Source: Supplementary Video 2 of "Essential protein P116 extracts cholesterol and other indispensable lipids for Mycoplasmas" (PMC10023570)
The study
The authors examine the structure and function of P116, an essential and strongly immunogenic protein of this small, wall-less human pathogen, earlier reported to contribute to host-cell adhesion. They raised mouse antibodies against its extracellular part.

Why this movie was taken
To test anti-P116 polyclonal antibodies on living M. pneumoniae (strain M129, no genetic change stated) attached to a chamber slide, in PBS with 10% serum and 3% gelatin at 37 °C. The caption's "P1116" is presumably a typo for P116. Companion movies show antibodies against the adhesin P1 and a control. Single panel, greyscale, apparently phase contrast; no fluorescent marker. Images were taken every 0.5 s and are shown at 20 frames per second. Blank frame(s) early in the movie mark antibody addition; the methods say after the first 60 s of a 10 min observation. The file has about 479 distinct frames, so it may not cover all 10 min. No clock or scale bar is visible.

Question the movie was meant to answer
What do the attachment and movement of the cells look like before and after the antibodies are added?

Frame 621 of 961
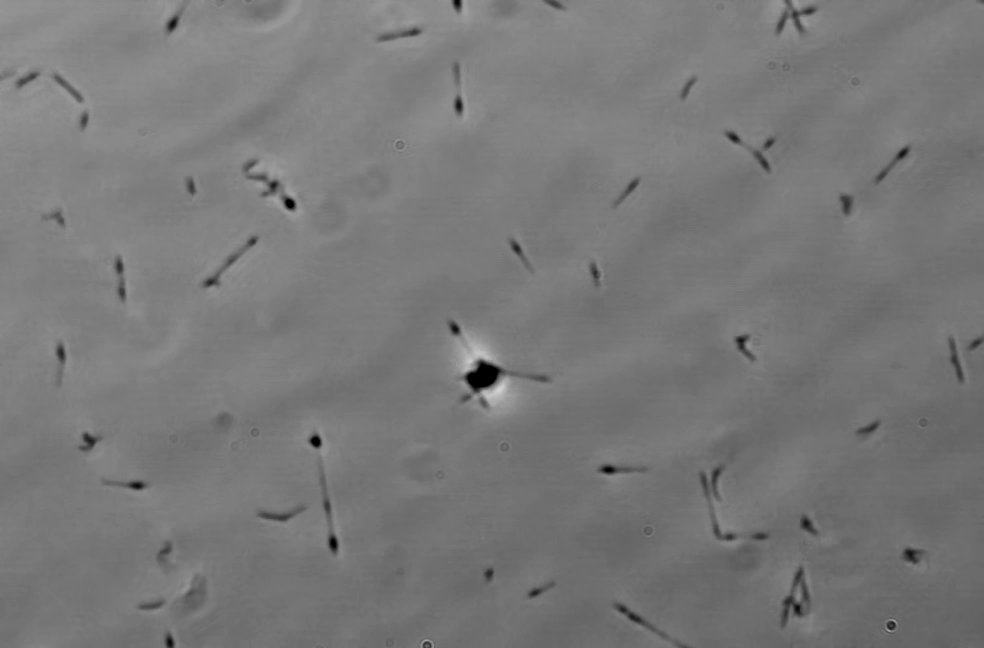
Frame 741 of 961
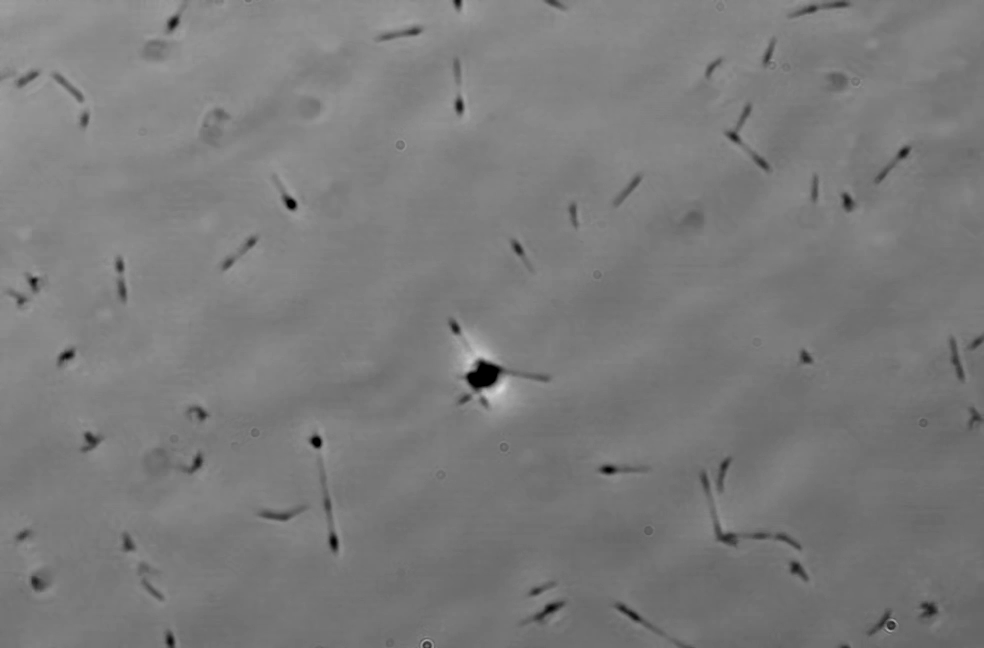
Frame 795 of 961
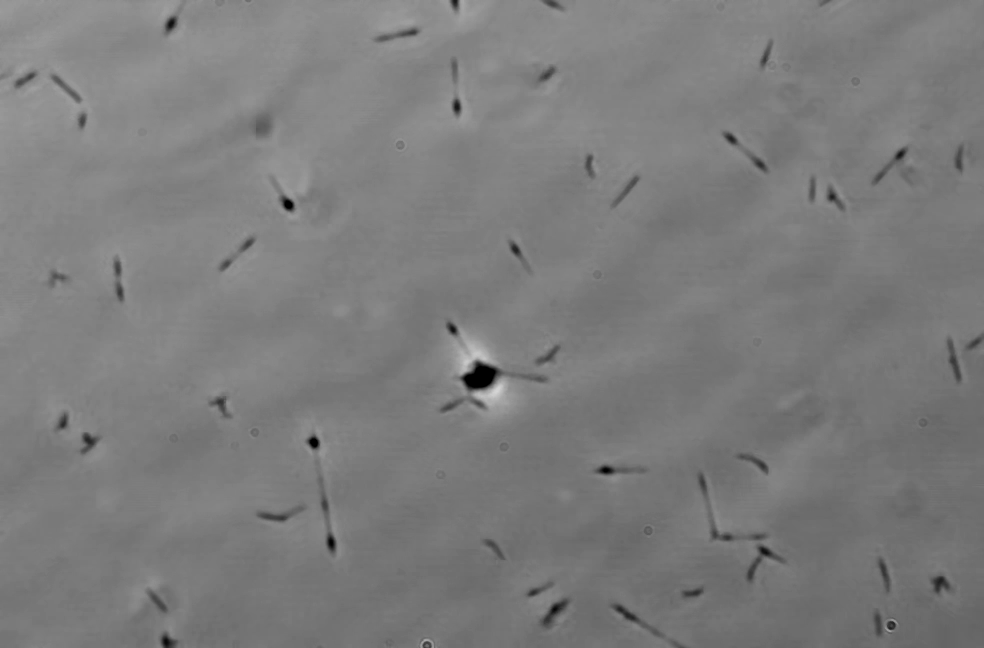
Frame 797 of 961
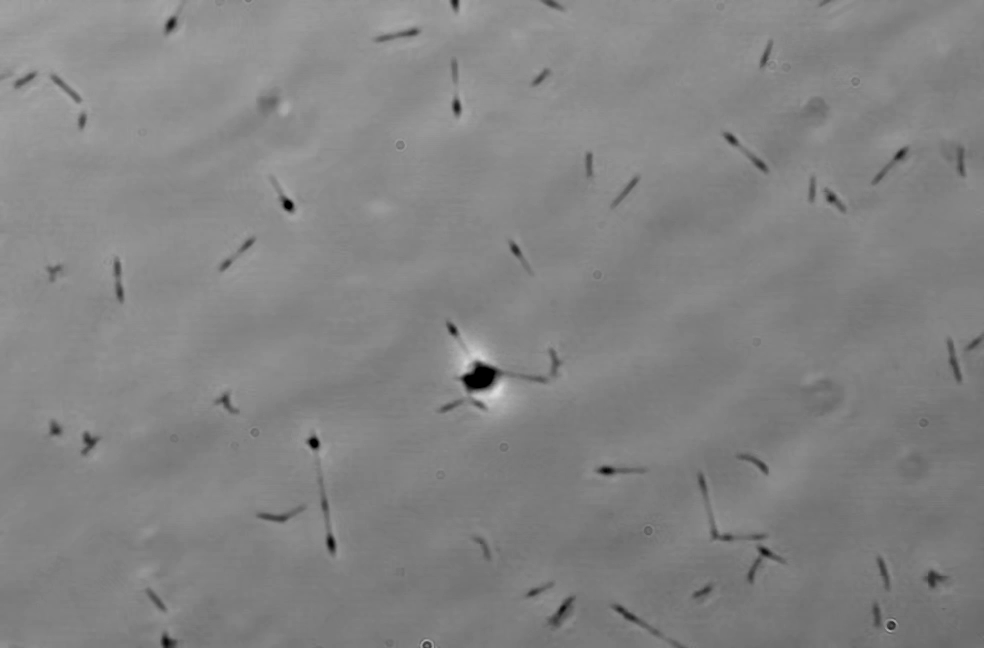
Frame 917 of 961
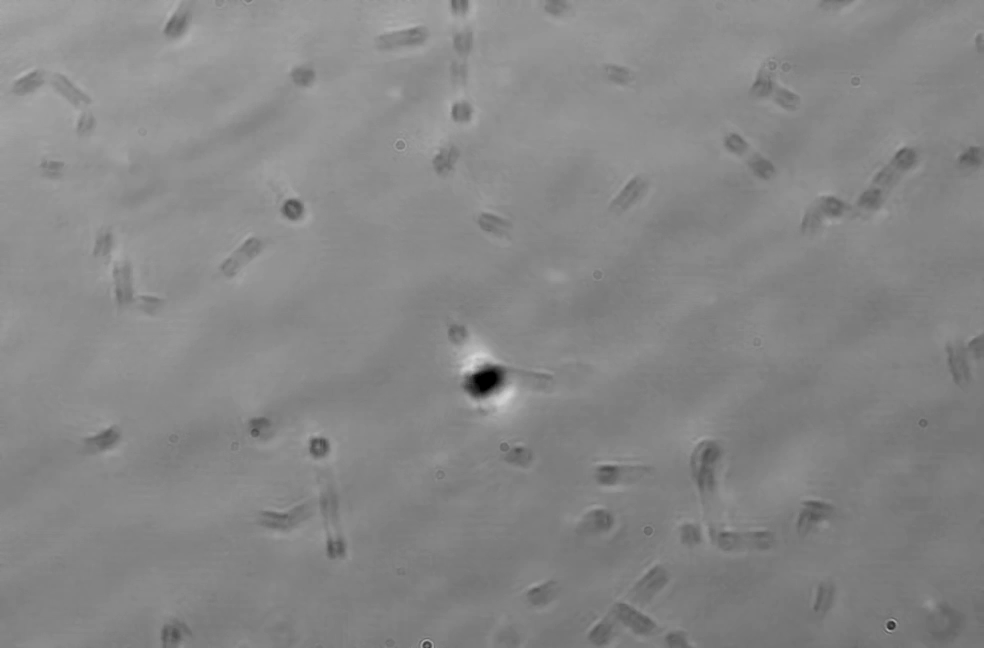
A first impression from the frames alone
A stationary rod starts a slow, steady, nearly straight creep. This rod keeps the same place relative to the clump in every sampled view from about frame 440 to 659 (nominally 55 s). It then shifts in one direction at each later sampled view through 878. The steps look alike, about one short cell length per nominal 7 s, and the body stays roughly aligned with its path. The clump and neighbouring holders do not move with it, so stage drift is unlikely. My notes describe gliders covering about a cell length every 2 s, so this is several times slower. The earlier notes sorted cells only into gliders and holders; this looks like a third state. Inference: it could be working with few active adhesins, partly blocked by antibody, dragging a rear attachment, or recovering from a pause.

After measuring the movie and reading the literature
Some gliding bacteria keep a steady slow pace
A resting Mycoplasma pneumoniae cell set off at a steady pace about four times slower than most moving neighbours, and in this one movie tracked cells fall into a slow and a fast group; a few slow cells also occur without antibody, but the cause is untested.

Limits first. Two separate speed groups are clear in one field only. In the control, rod-shaped tracks (6 slow, 1 middle, 8 fast of 17) barely favour two groups (BIC 40.4 vs 39.1), and before antibody 0 of 4 rod-shaped tracks were slow. Tracks are fragments, not counted cells.

The reader's rod is real and is one cell. It was left when the upper part of a two-part body departed at about file frames 411-423, then held its place relative to the clump until about 673. During a short loss of focus it turned, began to move by about 675-681, and soon reached about 2 px per distinct image. It kept near that pace to the last frame with no stop and no fast burst, speeding up slightly at the end. Clump and near neighbours stayed put. The path is wavy, then bends right after about 870 with the body turning along it. That is self-driven gliding; only 'nearly straight' needs softening.

Is it a third state? Of 99 directed tracks in this movie, 23 were slow, 3 in between and 65 fast, with means near 2 and 8.5 px per image; two groups fit far better than one (BIC 85 vs 203). Rod-shaped bodies alone give 17, 1 and 28 of 48. Synthetic rods added to the real frames at the missing middle speeds were found 24 times of 24, so the gap is not a tracking blind spot. By eye about 14 of the 23 slow tracks are clean single gliders. The rod lies on the slow peak.

Antibody is not required for slow gliding: single-looking slow cells occur in the control, and two tracks (27, 54) moved slowly before addition, partly out of focus. Whether it changes the slow share is untested; fast tracks became fewer later (22, 22, 16, 10). The anti-P1 movie had 6 directed tracks, too few.

The cause is untested. Slow bodies were longer here, fitting division or drag, but not in the control, and this rod is of ordinary length. Slow recovery from a pause is unlikely: the plateau comes quickly and lasts, and three other resting cells leave directly at high speed.

The source paper counts motile and detached cells, gives no speeds, and Fig. 1 shows fixed cells and structure only. The nearest paper opened, PMC8498583, reports a narrow speed for untreated M129 and slowing with sialyllactose. Left as new is the slow group within one field. Searches found no such report, but key older work could not be read.

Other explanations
1. Antibody slowed this cell: about 10%. For: anti-P1 slows gliding (PMC11984735; PMC4923136 citing Seto 2005); 0 slow of 4 rod-shaped tracks before addition; fast tracks fell 22, 22, 16, 10 by quarter of the movie, and the control is too small to compare. Against: slow gliders in the control; slow tracks by quarter 6, 10, 8, 6; paper reports no anti-P116 effect.
2. Dividing cell or dragged second body as the cause of slowness: about 30%. For: slow windows longer in the main movie (33.4 vs 27.0 px), several slow tracks 35-40 px, this rod lost a partner about 125 images before it moved. Against: this rod is about 30 px and single-looking; no length difference in the control (24.8 vs 26.2).
3. Slow recovery from a pause: about 5%. Plateau is quick and lasts about 135 images; three other resting cells launch straight into fast gliding (99, 136, 220).
4. Drift, flow or debris: under 2%. Body follows heading; neighbours stay.
5. Different cells at the sampled positions: under 2%; one continuous track.
6. Focus or stage shift released it: about 10%; one coincidence, near neighbours did not start.
7. Two groups produced by the tracker or by fragments: about 15%. Blind spot excluded by injection; repeat counting of cells is not.

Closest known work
Nearest opened: PMC8498583. M129 0.47 +/- 0.08 um/s, 500 per strain; free sialyllactose slows 0.33 to 0.19 um/s; FH 0.21. Same: gliding can be slow when binding is reduced. Differs: slowness by treatment or strain; one mean and a narrow SD for untreated M129 (Fig. 5D distribution not viewable, may hold a slow tail). Left as new: slow and fast groups within one field, and one cell starting from rest and holding the slow speed.
PMC11984735 (opened): same set-up and largely the same question; anti-P1 slows then detaches moving cells; motile fractions in the passages read. PMC4923136 (opened): review, up to 1 um/s; gliding speed changed by anti-P1 and by kinase or phosphatase deletion. PMC8191905 (opened): wild type 195 +/- 33 nm/s at room temperature, straight-moving cells selected; speed depends on HMW2 length. PMC1064011 (Seto 2005): could not be opened. Older studies of single-cell speed and pauses (Radestock and Bredt 1977; Hasselbring 2005, 2006) were not read and may already describe slow gliders.

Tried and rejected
Identity swap in the defocus or with a faster cell passing at 795-849: rejected by frame-by-frame viewing. A combined tracking script returned nothing and was rerun in pieces. Loose speed windows mixed swaying holders with gliders, so directed, body-aligned, in-focus windows were used. Automatic state-switch counts contained tracker errors; several 'switches' seen by eye were a swaying holder, a passing cell or a rest-to-fast launch, so they are not evidence. Tracker blind spot at middle speeds: rejected by injected synthetic rods. My first claim that the two groups repeat in the control was narrowed: with rod-shaped bodies the two-group fit is barely better. The pre-antibody claim was narrowed for the same reason. Track 217 looks like a tumbling clump; 25, 26, 236 and 260 look held or merged. Absolute speed not claimed.

